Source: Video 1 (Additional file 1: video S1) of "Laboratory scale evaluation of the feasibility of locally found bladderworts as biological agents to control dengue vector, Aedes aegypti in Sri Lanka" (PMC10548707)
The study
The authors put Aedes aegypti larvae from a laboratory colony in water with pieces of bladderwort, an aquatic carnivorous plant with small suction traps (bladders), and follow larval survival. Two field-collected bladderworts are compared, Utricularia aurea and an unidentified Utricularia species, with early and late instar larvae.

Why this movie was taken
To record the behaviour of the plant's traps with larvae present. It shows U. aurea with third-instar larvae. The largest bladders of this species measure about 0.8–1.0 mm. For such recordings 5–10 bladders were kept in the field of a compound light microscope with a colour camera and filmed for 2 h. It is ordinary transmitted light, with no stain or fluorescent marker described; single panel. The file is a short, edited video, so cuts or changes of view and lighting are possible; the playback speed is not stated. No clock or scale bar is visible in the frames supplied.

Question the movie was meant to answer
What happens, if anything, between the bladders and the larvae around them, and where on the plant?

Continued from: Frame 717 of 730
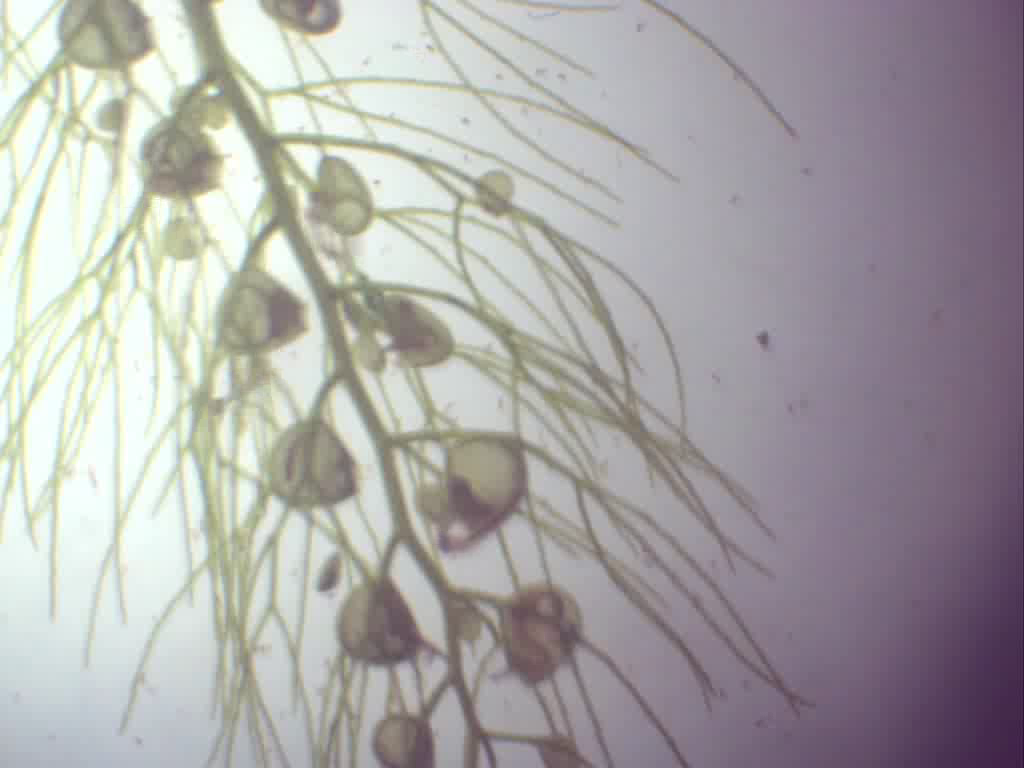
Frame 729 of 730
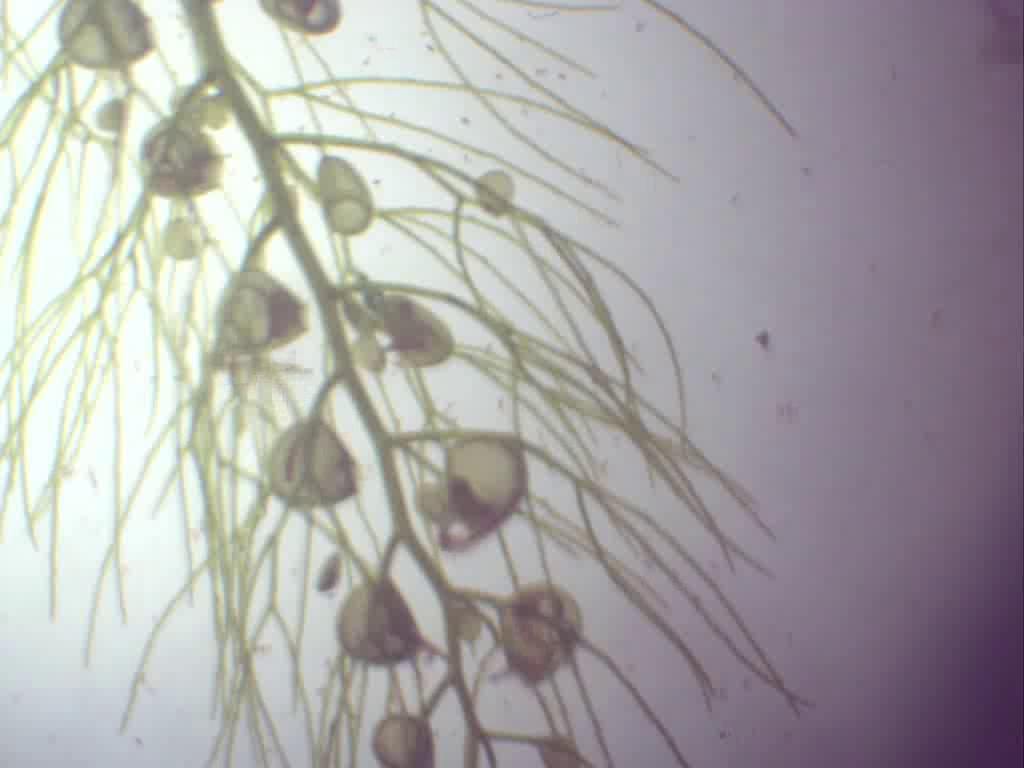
Two larvae remain free, while the three marked traps keep their probable catches. The larva by the ringed bladder leaves at once, clears the leaf tips and heads out of view, alternating between straight, bent and blurred postures. In one straight pose its rounded head faces back toward the shoot, which fits the tail-leading wriggle known in mosquito larvae. The ringed bladder is left pale and unchanged, so that contact was not a grip.

Below the first marked trap, another larva curves and stretches toward the next trap down, then returns to the first trap's lower margin. It is probably browsing and is not caught here.

The dark bands in the second trap rearrange slightly again within its outline, supporting live, confined prey. The first and third traps change little.

The movie supports whole-body capture by mature bladders near the axis, while the leaf segments hold nothing. Suction strokes, death and digestion were never resolved.

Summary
*Utricularia aurea* bears stalked bladders on finely divided leaves. From work on other bladderworts, glands pump out water, trigger hairs release an inward-opening door, and the springing walls suck in prey within milliseconds (PMC5431978). Playback speed is unknown, so times are frame numbers. Larvae swim and browse among the traps from the start. Three bladders marked by the authors each take one. At the first, a larva held its head end at the bristled, axis-facing margin from about 211 to 243 and was gone by 245, leaving a dense mass that persisted to 729. At the second, a larva lay beside the trap until 425 and was gone by 427, replaced by folded bands that kept rearranging. At the third, a larva browsed across the trap until 665, its tail swinging outside, and was gone by 667, leaving new folds in the lumen. A large pale bladder changed between 495 and 497, but only across a hidden cut, so its cause and speed are unknown. Other larvae touched traps repeatedly and left.

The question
Largely answered. Larvae wander onto the bladders and browse there, and three are very probably sucked in whole or nearly whole, each within two frames of continuous footage. All three traps are large bladders close to the main axis. Just before each loss the larva's head end lay at the trap's axis-facing side, so the mouths probably face the axis and entry was probably head-first. The evidence is strong for the first and second traps, and nearly as strong for the third, which already held older dark material. No larva is held by the leaf segments, and many contacts end in escape. The movie resolves no suction stroke, trapdoor, death or digestion, and gives no capture rate. The larvae are about 1.3–1.5 times as long as the largest bladders, or roughly 1.1–1.5 mm if those are 0.8–1.0 mm, so these frames do not securely show that typical third instars can be taken. In *U. macrorhiza*, third instars were not swallowed whole but were held by the siphon and suffocated (PMC7175535).

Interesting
1. Prey may survive capture. In the second marked trap, bands regroup from 427 to 729 within a fixed outline, at first about four times more than the contents of other traps change. Fairly confident that something moves inside; less sure it is a live larva. Crustaceans sucked in by *U. australis* lay motionless, and trapped prey is said to die from lack of oxygen (PMC5431978). Continuous side-view filming and dissection at set intervals would test survival, with oxygen microsensors testing suffocation.

2. Larvae may trigger traps by feeding at the mouth. The first larva kept its head at the axis-facing margin for over 30 frames before it vanished, and the third worked over its trap for about as long. Confident about the delay; the cause is a guess. The trap may have been regaining suction, or the mouthparts may have reached the trigger hairs only late. High-speed side-view imaging of the mouth would separate these.

3. Contact often fails to cause capture. The ringed bladder was touched repeatedly (417–449, and again near 717), and larvae spent long spells at the trap below it (457–495) and the uppermost bladder (585–637), without visible capture. These traps may be immature, unset or already filled, or their trigger hairs may have been missed. Confident about the contacts, not the cause. Measuring wall curvature, then touching the hairs with a fine probe, would separate these.

